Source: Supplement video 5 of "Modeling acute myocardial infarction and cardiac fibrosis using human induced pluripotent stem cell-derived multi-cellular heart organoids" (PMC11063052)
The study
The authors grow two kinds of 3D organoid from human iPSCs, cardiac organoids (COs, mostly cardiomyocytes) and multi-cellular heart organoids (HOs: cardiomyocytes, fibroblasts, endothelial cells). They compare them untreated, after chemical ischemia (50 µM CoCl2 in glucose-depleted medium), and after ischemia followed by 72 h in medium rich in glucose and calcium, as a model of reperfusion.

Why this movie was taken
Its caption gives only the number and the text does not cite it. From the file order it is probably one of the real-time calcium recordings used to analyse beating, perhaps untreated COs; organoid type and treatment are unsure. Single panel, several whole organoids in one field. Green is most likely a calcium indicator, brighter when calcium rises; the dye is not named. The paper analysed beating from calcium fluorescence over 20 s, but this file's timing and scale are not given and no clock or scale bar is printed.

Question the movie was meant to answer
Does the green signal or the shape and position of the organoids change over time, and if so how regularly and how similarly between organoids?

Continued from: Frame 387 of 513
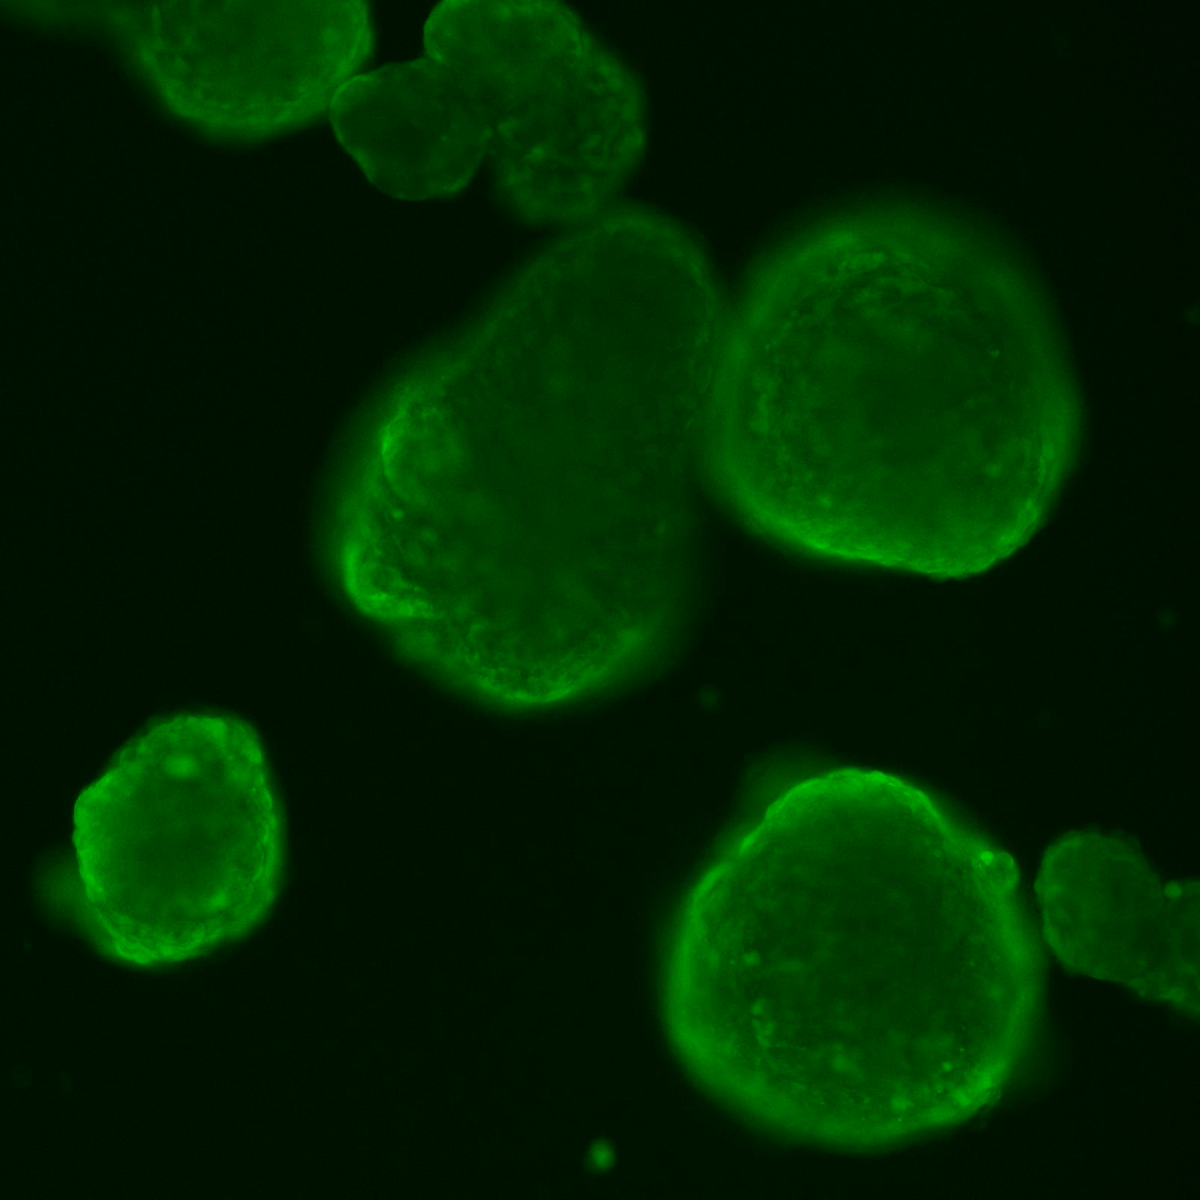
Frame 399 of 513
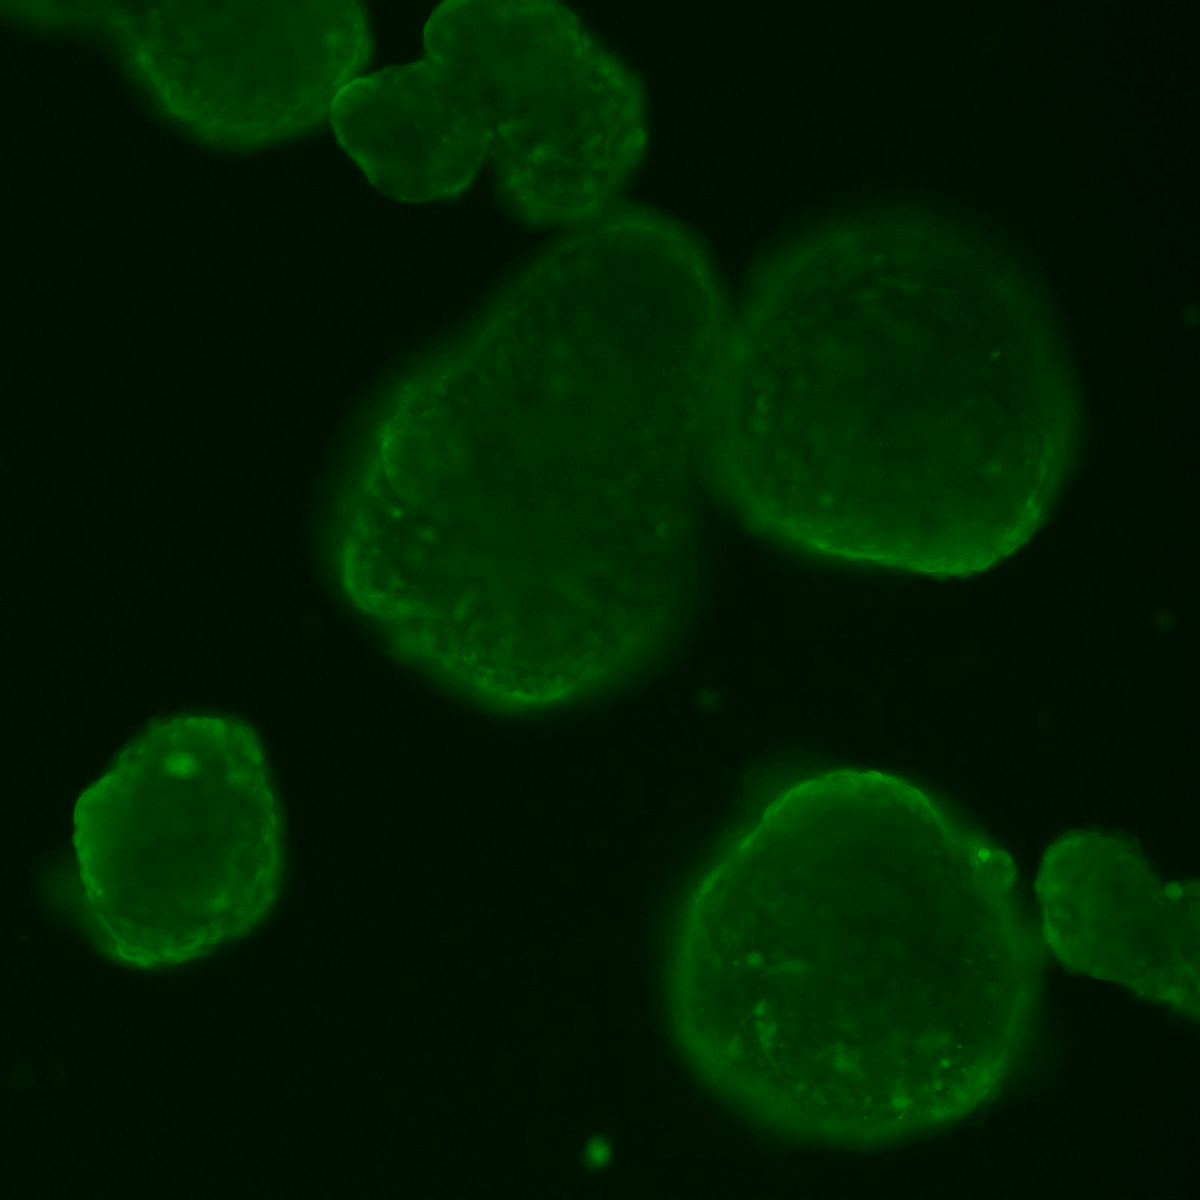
Calcium clearance dominates this interval as the clustered beats end in relaxation. By the image that stands from frame 389 to 396, the small isolated organoid has lost about three quarters of its rise and the elongated one's free flank about a third. The round and large lower organoids are still elevated then and approach rest only by 397–399, about 13 frames after they were bright. Fast release followed by slower removal through SERCA and the sodium-calcium exchanger fits this, and the different rates may reflect differing pump activity or staggered activation. The upper-edge organoid's lower margin moves slightly outward as its calcium falls, which fits mechanical relaxation on top of a slow drift under way since the start.

The lobed organoid touching the elongated one fires against this trend, bright at 389 and near rest by 397–399. This is about 16 frames after 373, so its fast pacemaker continues undisturbed. The elongated organoid keeps dimming, but it may be refractory so soon after its own beat, so this is a weak test of coupling. The lobed organoid beside the large lower one stays at rest.

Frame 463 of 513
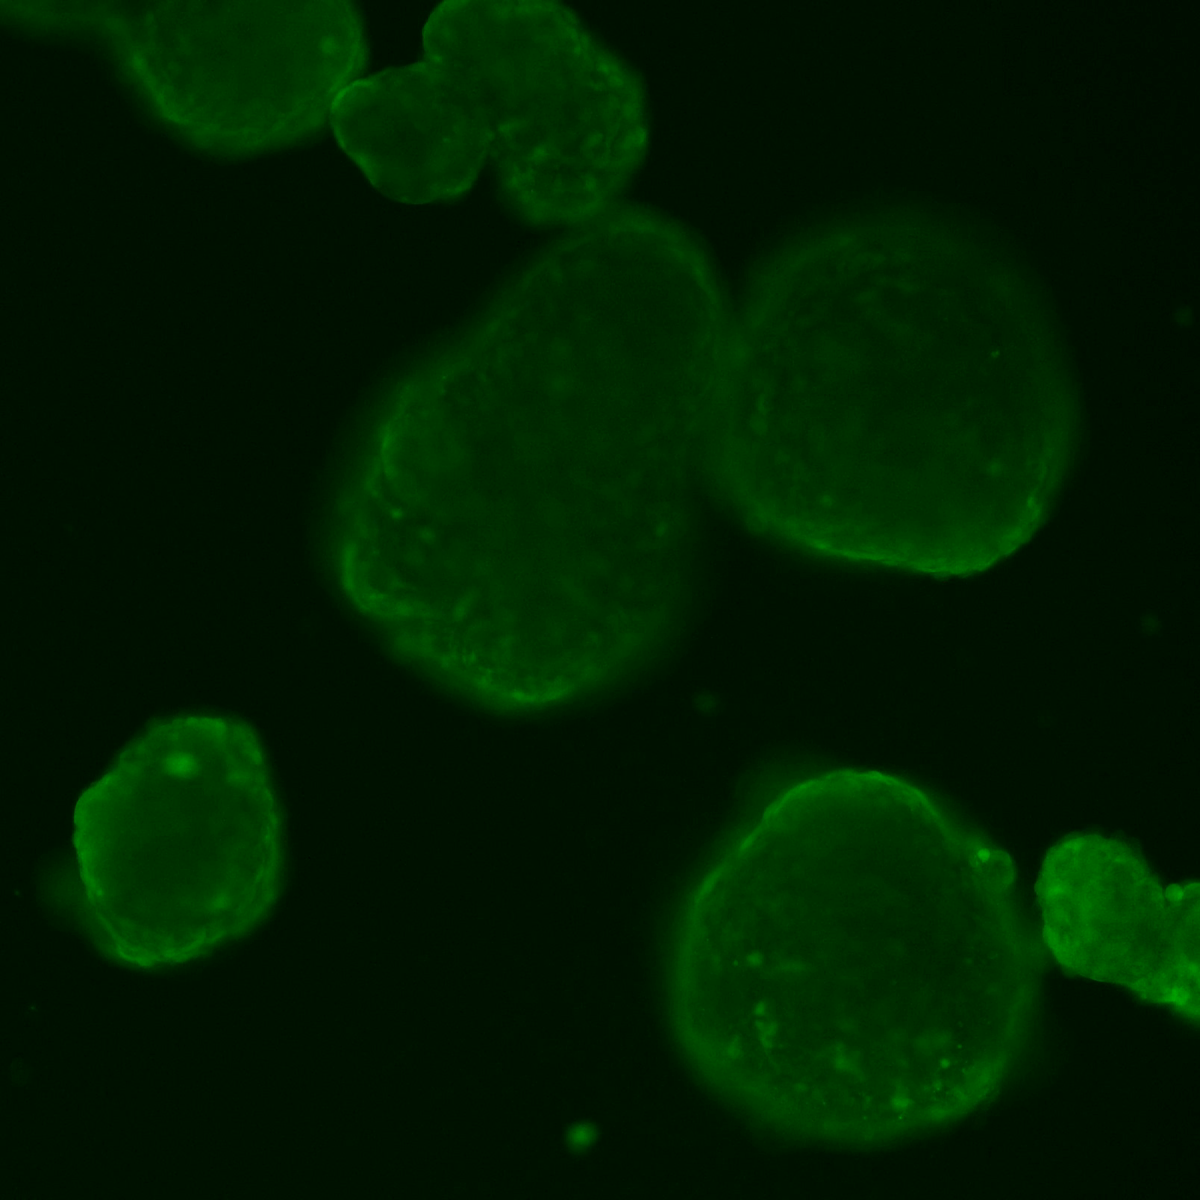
The organoids keep pacing themselves, but the large lower one and its lobed neighbour hold a common rhythm. The lobed one fires at frame 402 and the large one 11 frames later at 413; the lobed one fires again in the span 428–437, the large one by 438–446, and the lobed one once more at 459. The large organoid's beat at 384 likewise followed the lobed one's at 373 by 11 frames. Both therefore run at about 29 frames in a constant order, lobed one first. Loose electrical or mechanical entrainment explains this most simply, while equal independent periods remain possible because nothing has perturbed either one.

The round organoid fires throughout from about 438 to 446, roughly 55 frames after 386, while its elongated neighbour stays dim, again without visible spread. The elongated one shows no transient in any image, so its slow cycle has again lengthened beyond 70 frames.

The small isolated organoid, firing at 410 and about 438, keeps its 26–28-frame cycle. The upper lobed one, bright at 449–451, fits four cycles near 16 since 389, while its small lobe changes little.

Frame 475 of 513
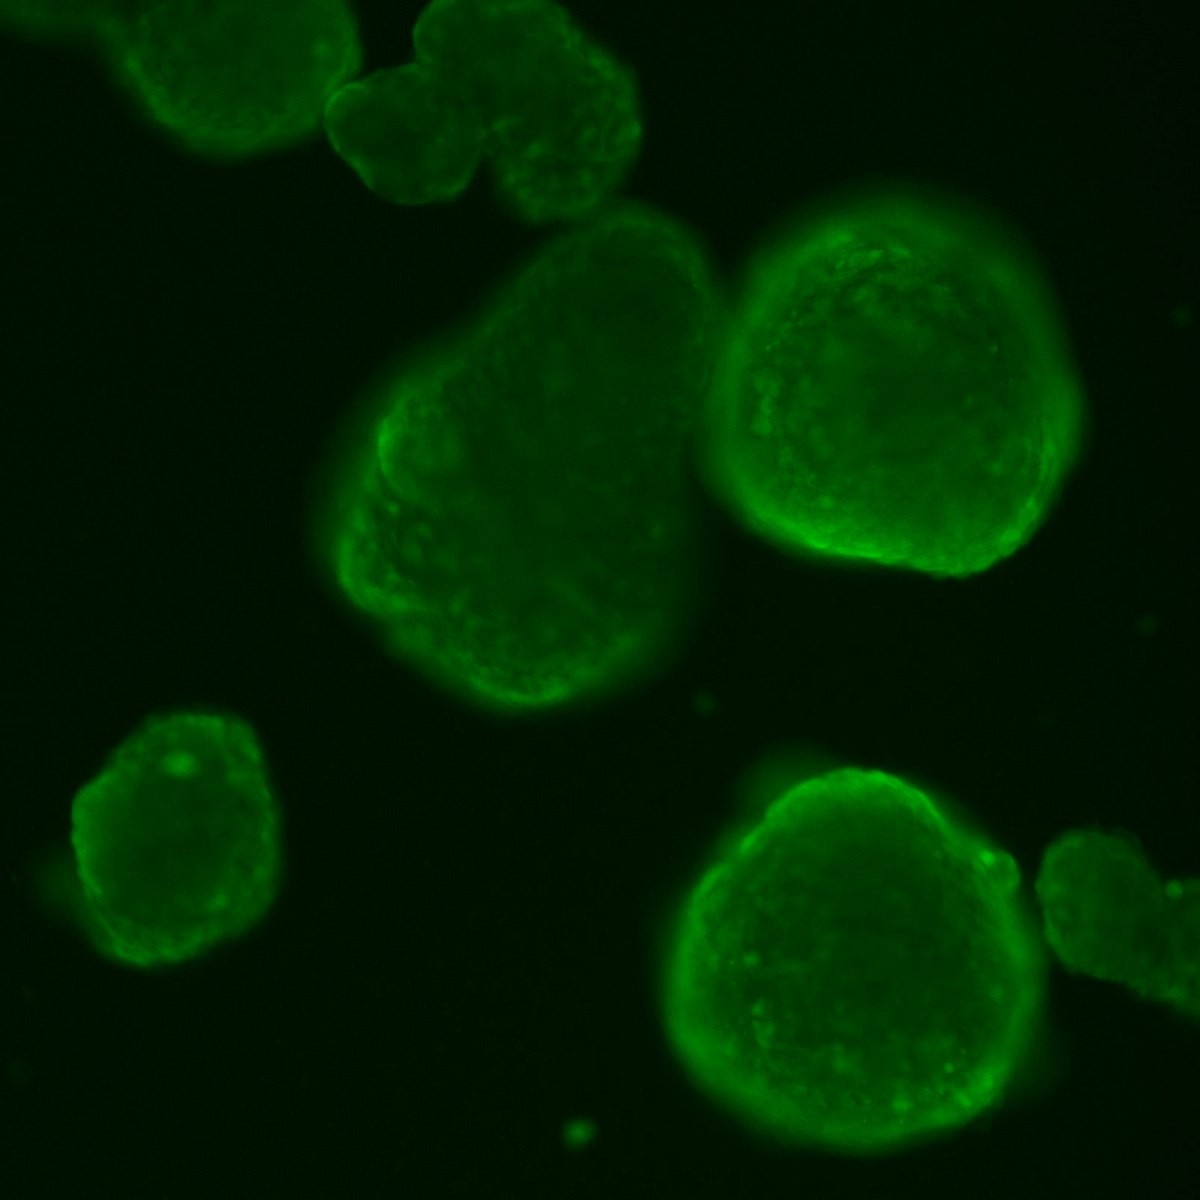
Two groups of beats pass through the organoids. The small isolated organoid, upper-edge organoid and upper lobed one brighten by frames 464–467 and fade by 471–473. The small isolated and lobed ones keep cycles near 26 and 16 frames. The large lower organoid then starts at 470, 11 frames after its lobed neighbour's beat at 459, and so stays on its 29-frame rhythm.

The elongated organoid fires from 470, again along its free flank and lower end, and is already fading at 475. This is about 84 frames after its last beat, matching the previous 83, so its rhythm has slowed from the earlier 60–68. Its round neighbour is dim at 470, partly bright at 473 and strong throughout at 475, lagging by about three frames.

All seven of the elongated organoid's beats have now fallen within ten frames of a round-organoid beat, which is closer than chance alignment would usually give, so weak electrical or mechanical interaction deserves more weight. Their changing order and the weak rise at the contact side still argue against reliable conduction.

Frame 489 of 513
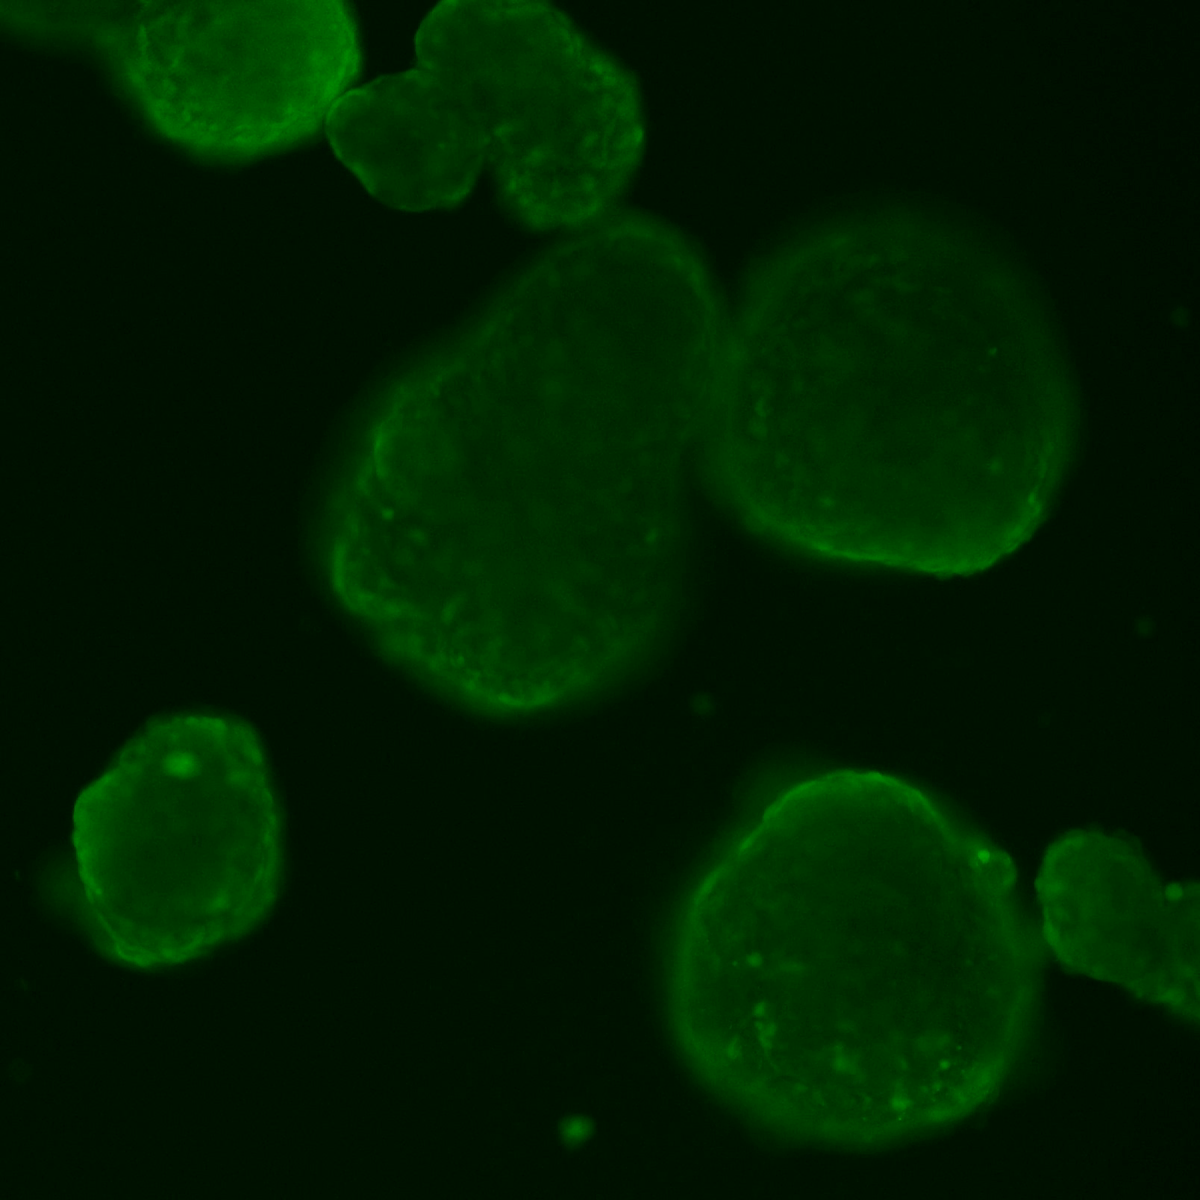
Calcium clearance ends the cluster of beats in the three large organoids. The round and large lower organoids are still bright at frame 477, drop by 480 and settle near rest by about 484–487, while the elongated organoid's free flank fades with them. SERCA and the sodium-calcium exchanger probably drive this decline; the shared step looks steeper than it is because each image stands for two or three frames. As it relaxes, the elongated organoid does not return to its old place but slides and turns together with the upper cluster pressing on it, probably a passive shift of loosely attached tissue.

The upper lobed organoid fires by 480–483, about 16 frames after its last beat, and is dimming by 487. Its elongated neighbour does not respond, although recent firing may have left it refractory. The upper-edge organoid then lights throughout by 488, about 21–22 frames after its previous beat, close to its early interval.

The lobed organoid beside the large lower one stays dim through 489. It is the leader of that pair and fires about 18 frames after the large one, so a beat was due only about now, and its silence does not speak against entrainment.

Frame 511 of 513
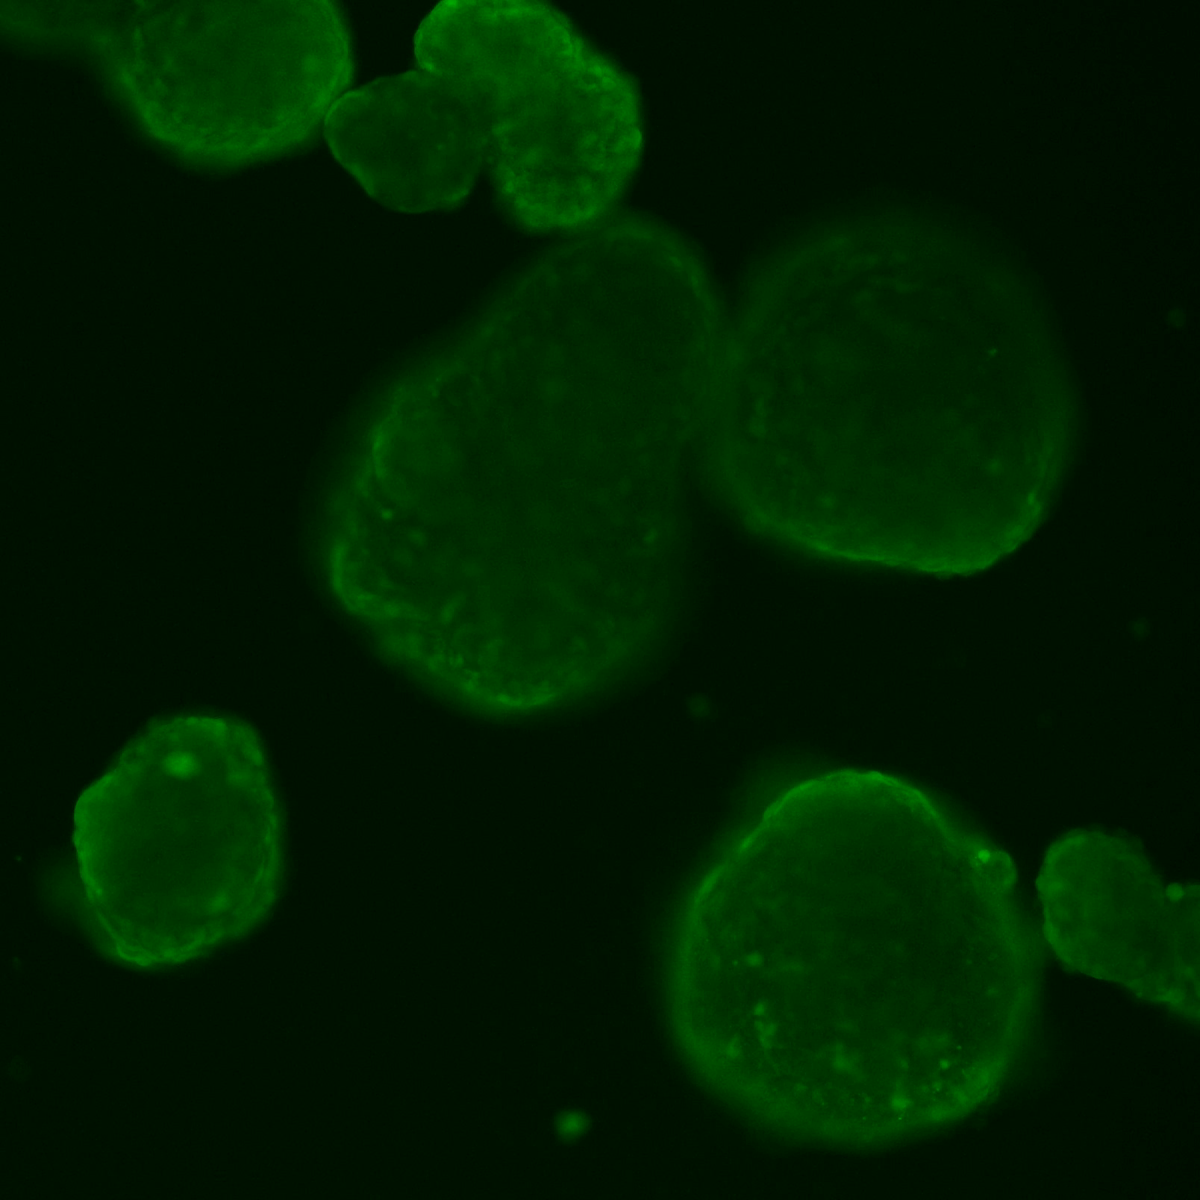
The organoids end the recording much as they began, most of them running their own calcium cycles. The lobed organoid beside the large lower one fires in the image that stands from frame 491 to 498 and is back at rest by 499, when the large one is bright throughout. This is the same order as in every earlier cycle, the lobed one first and the large one within about ten frames, so the pair has kept step to the end. Slow coupling fits this better than chance, though it is not proved. The large organoid's beat comes about 29 frames or slightly more after 470, and it clears most of its calcium by 511.

The small isolated organoid also fires in the span 491–498, about 27 frames on, keeping the steady rhythm it has shown. The upper lobed one is brighter in that same span and again at 511, with rest between. Because the image does not change for eight frames, this fits a beat near 496, on its usual 16-frame cycle.

The round and elongated organoids stay dim in every image, consistent with their longer pauses, and the lobed neighbour's beats do not visibly enter the elongated one.

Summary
Each organoid behaves as a small beating tissue. In cardiomyocytes generally, excitation opens calcium channels, stored calcium is released, and SERCA and the sodium-calcium exchanger clear it. Here most organoids brighten within one or two images and fade over roughly five to twelve frames, consistent with fast release and slower removal. Each image stands for two or three frames, sometimes up to ten, so onset times are coarse.

The upper lobed organoid cycles every 16 frames or slightly less, the upper-edge one about every 21, and the small isolated one about every 27. The large lower organoid and the lobed one beside it both run at about 29 frames. The round one is erratic, with gaps from about 16 to 63 frames. The elongated one fires mainly along its free flank, every 60–68 frames to 303, then 83–84 apart. The round organoid's touching edge pulls inward with its beats, and the elongated organoid's narrow end is tugged after it, so the two are probably mechanically attached without reliable electrical coupling.

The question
The movie answers this well in frames. Calcium changes repeatedly, but differently in each organoid: the small isolated one is bright at 65 and 387 and resting at 1, 213 and 511, while the large lower one is bright at 213 and 387 and resting at 65. Five organoids are regular, the elongated one is slow and lengthening, and the round one is irregular. Clusters near 387 and 473 probably arise when separate phases overlap.

Beating moves tissue edges only slightly. In addition, the upper-edge organoid drifts toward the elongated one throughout, about half of it before 387, and the elongated organoid and upper cluster slide between about 470 and 490, probably passively. Beat rate in real time, treatment effects and organoid type cannot be determined.

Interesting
First, the large lower organoid and its lobed neighbour share one period and keep one order for the whole movie, the large one firing about 11 frames after the lobed one (27–38, 201–212, 287–298, 402–413, 459–470). Their blurred margins meet just out of focus. Slow coupling is likely, but equal pacemakers are possible. In fused spheroids, action potentials cross a fibroblast region with a long delay [PMC5929561], and cardiac spheroids without direct contact can synchronise mechanically [PMC8313529]. Pacing one, with and without a gap-junction blocker or physical separation, would distinguish these.

Second, all seven beats of the elongated organoid fall within ten frames of a round-organoid beat (49, 117, 178, 240, 303, 386, 470), yet in changing order. Weak electrical or stretch-mediated interaction is possible. I am cautious, because its beats from 178 onward also fall close to those of the large lower organoid, which it does not touch. A longer recording and the same pacing test would help. Its rise also stays weak near the contacts, which may mean that active cardiomyocytes are confined to the free flank; ratiometric imaging, then troponin and connexin-43 staining, would test that.

Third, the small bud on the large lower organoid beats with its host, but one round cell beside it stays bright from about 49 to 100, through two host beats, and never repeats. A non-myocyte or injured cell is my guess; movement or focus could contribute. Cell-type and viability staining of that spot would test it.

